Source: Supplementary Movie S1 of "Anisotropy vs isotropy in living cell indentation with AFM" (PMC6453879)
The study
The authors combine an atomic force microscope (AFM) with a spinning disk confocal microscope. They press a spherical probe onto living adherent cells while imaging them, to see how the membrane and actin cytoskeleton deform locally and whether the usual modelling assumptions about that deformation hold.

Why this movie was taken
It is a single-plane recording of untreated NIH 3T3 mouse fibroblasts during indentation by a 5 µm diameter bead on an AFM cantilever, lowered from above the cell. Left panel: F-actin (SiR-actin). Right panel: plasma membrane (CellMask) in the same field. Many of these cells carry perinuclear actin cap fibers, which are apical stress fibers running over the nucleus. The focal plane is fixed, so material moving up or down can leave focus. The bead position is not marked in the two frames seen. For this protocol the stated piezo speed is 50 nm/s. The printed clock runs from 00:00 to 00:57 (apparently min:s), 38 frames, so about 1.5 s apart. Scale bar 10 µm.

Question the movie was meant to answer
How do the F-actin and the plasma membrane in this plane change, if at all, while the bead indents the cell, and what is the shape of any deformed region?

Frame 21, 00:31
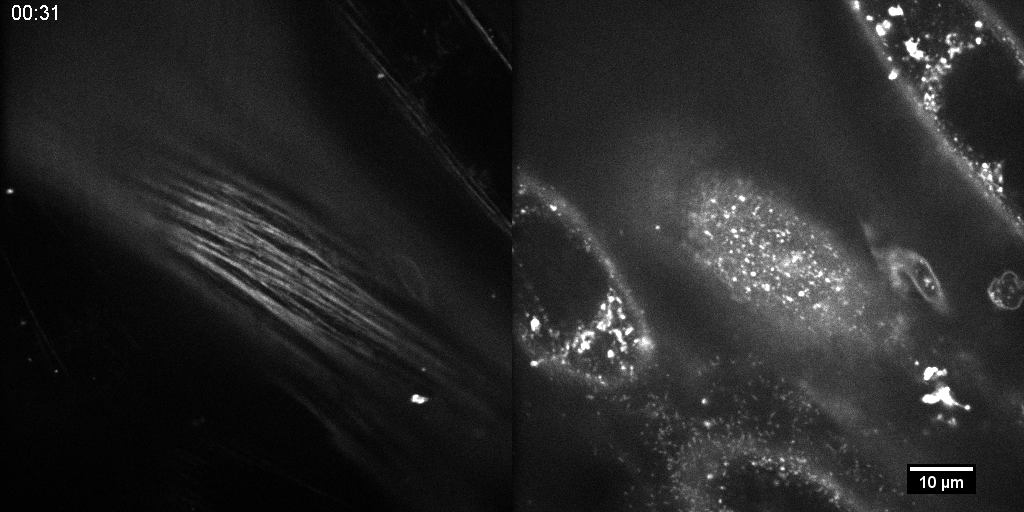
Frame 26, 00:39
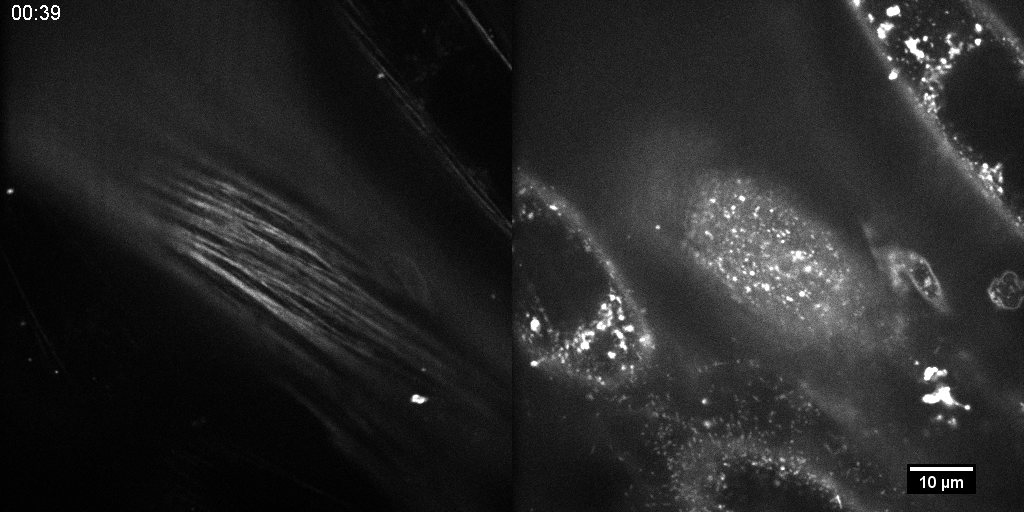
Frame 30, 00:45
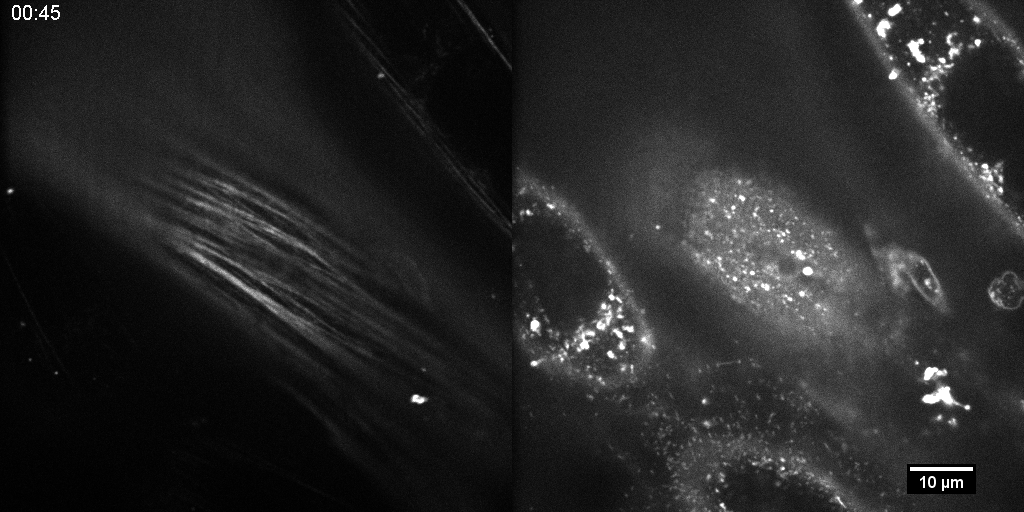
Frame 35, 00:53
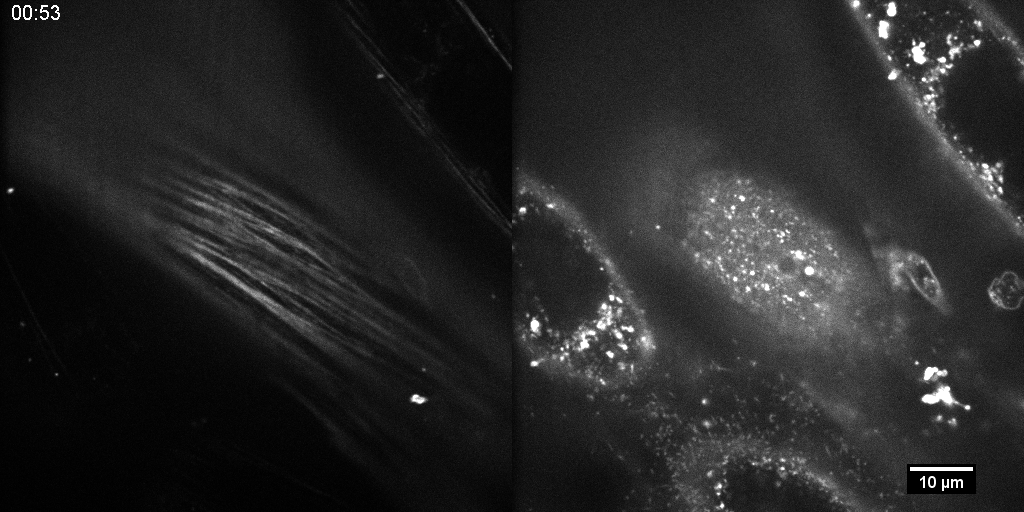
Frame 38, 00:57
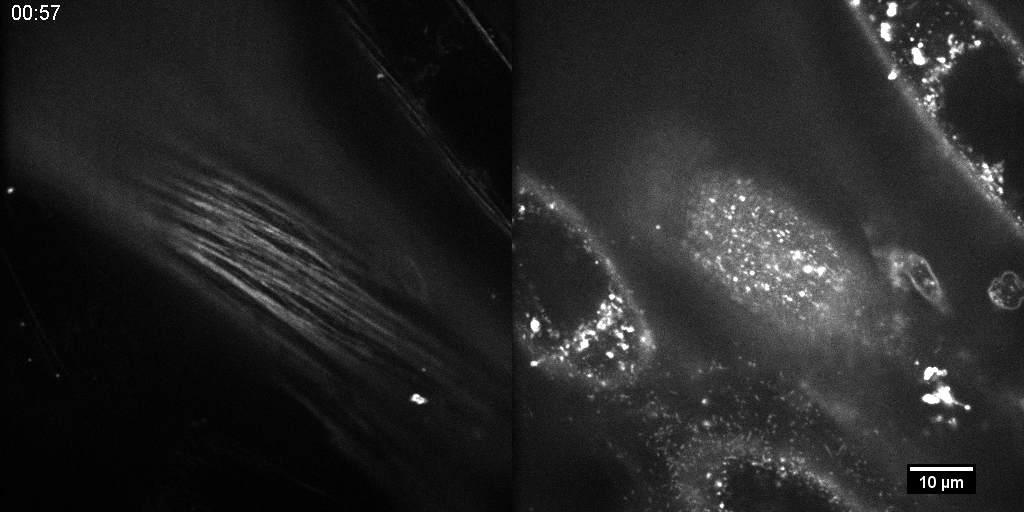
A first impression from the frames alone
A large membrane punctum brightens beside the dent and does not follow the reversible depth cycle. A compact CellMask body appears or brightens from about 00:32 to 00:37. It is among the brightest objects on the apical patch and holds its position from deepening through retraction. The surrounding haze, core and actin go through the plane and come back, but this body stays bright through the maximum and is still bright at 00:57, perhaps somewhat smaller. A lasting change among reversible ones could be membrane area gathered at the edge of the indented zone, as a fold, a caveola cluster or an early endocytic body. It could also be a vesicle pressed up against the cortex. Its offset from the dent slightly exceeds the 2.5 µm bead radius, so dye stuck to the bead is less likely but not excluded. Whether it is surface membrane or an internal vesicle is a guess.

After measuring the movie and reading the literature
Bright membrane spot rises and falls with indentation
In one fibroblast, a bright membrane-dye spot appears beside the dent as a bead presses in and mostly brightens and dims with dent depth, so it is probably a dye-filled body pushed into the microscope's fixed focal plane, although it dims less than its neighbours and the movie ends before showing whether it would disappear.

First, the limit. Whether the spot outlasts the bead cannot be tested: the movie ends while the dent is still present, and this cell has no z-stack. Everything below rests on one body, in one cell, during one indentation.

The body is real. In the membrane channel a spot about 1.6 by 1.3 µm emerges from about frame 22, saturates from frame 25 and stays in place to the end. It is not drift or general brightening: a nearby control punctum slowly dims.

It does follow the depth cycle, though imperfectly. Actin in the dent falls, turns at about frame 31 and recovers; the body rises, peaks at frame 31 and declines (r=-0.89; neighbouring cluster -0.94). In frame 38 dent actin is 61.4 and the body 7,530; on the way down, frame 25 gave 61.0 and 7,568. The cell had returned only to the depth where the body first saturated, so being bright at 00:57 is not evidence of a lasting change.

One measurement goes against this reading. At matched depth in frames 34-37 the body is on average 1.33 times brighter on withdrawal; across 22 other sites within 11 µm the median is 0.96 and the maximum 1.14, so none equals it. All four depth gauges show the excess, falling to 1.01-1.21 at frame 38, and the unsaturated skirt shows more. The approach trace is jumpy and the core clipped, but I cannot dismiss it. A second bright body present only in frame 31 suggests mobile vesicles.

Movie S3, in another cell line, covers a full cycle. Of six sites that brightened at maximum depth, five recovered by at least 86% and one weak site by 54%; two other spots, present beforehand, ended brighter. S3 therefore mostly, not wholly, supports reversibility.

The paper shows the body unremarked in Fig 3f and draws the fixed-plane geometry in Fig S3B. It states that deformation was reversible, illustrated only in MDA-MB-231. A different MDA-MB-231 cell in Fig 4e appears to have a bright blob near its dent. Side-view AFM elsewhere shows displacement without lasting change; membrane reservoirs form on stretch release, whereas this body appears during loading.

I infer, at about 65%, a dye-filled body pushed through a fixed focal plane, with some mobility. Its prior existence and internal position are untested. Dye on the bead is not excluded, because the two dent centres give offsets of 3.5 and 1.4 µm. Gathered membrane is unsupported, not disproved. What remains new is a modest unexplained excess in one body.

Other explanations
1. A mobile vesicle arriving in the plane largely independently of the bead: about 18%. For: steps at fr24-25, the one-frame body in fr31, excess on withdrawal, and sustained gains in unindented cells, e.g. (371,25), (465,43), (408,61), (207,484), an imperfect control because cut at another height. Against: the depth link.
2. Membrane gathered by indentation, or new endocytosis (first reader): about 10%. For: beside the dent; excess on withdrawal above 22 of 22 control sites; two pre-existing S3 spots end brighter, one 0.5 µm from the dent centre. Against: peaks at maximum depth then falls; rim sites in S3 mostly recover; authors report reversible deformation; lasting change unseen.
3. Dye or debris on the bead: about 7%. It would track depth too. Against: 3.5 µm from the dark-disc centre, beyond the 2.5 µm radius; but only 1.4 µm from the actin-dent centre, so not excluded.
4. Drift, bleaching, display scaling: rejected. Drift <=0.2 px; control punctum (290,293) falls from about 6,400 to 5,400 while the body rises.

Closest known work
PMC6453879 (source, passages and figures opened): same cell and body, in Fig 3f without comment; reports reversible deformation. Nearest known. What is left as new is only the unexplained 1.33x excess on withdrawal, in one body.
PMC5784156 (passages opened): side-view AFM of a membrane-labelled SKOV3 cell; punctate structures visible, layers tracked down under the bead, no measurable lasting height change. Same: vertical displacement. Differs: side view, no single bright membrane body analysed.
PMC4490354 (passages opened): after stretch release, membrane forms 0.5-1 µm reservoirs resorbed within about 2 min. Nearest mechanism for gathered membrane; differs in whole-cell stretch release, whereas this body appears during loading.
PMC9859760 (passages opened): caveolin-1 mechanoadaptation and AFM stiffness; passages read show no body beside a dent.
PMC5699187 (passages opened): lipophilic dyes including CellMask label any lipid structure.
PMC5953504 (listing only, not opened): AFM with confocal of clathrin endocytosis.

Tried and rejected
Drift, bleaching, display scaling, duplicated frames (frame differences steady). SiR-actin bleed-through: no actin-panel body. My first claim that no raised sites remain in S3 was too broad: two pre-existing spots ended brighter and one weak site recovered only 54%. My first claim that the excess was probably noise was weakened: 0 of 22 control sites match it. Offset as evidence against dye on the bead: weakened by the two dent centres. Six literature searches on indentation with endocytosis, caveolae, CellMask uptake, organelle displacement, membrane folds and combined imaging: no body appearing beside an AFM dent among the hits.

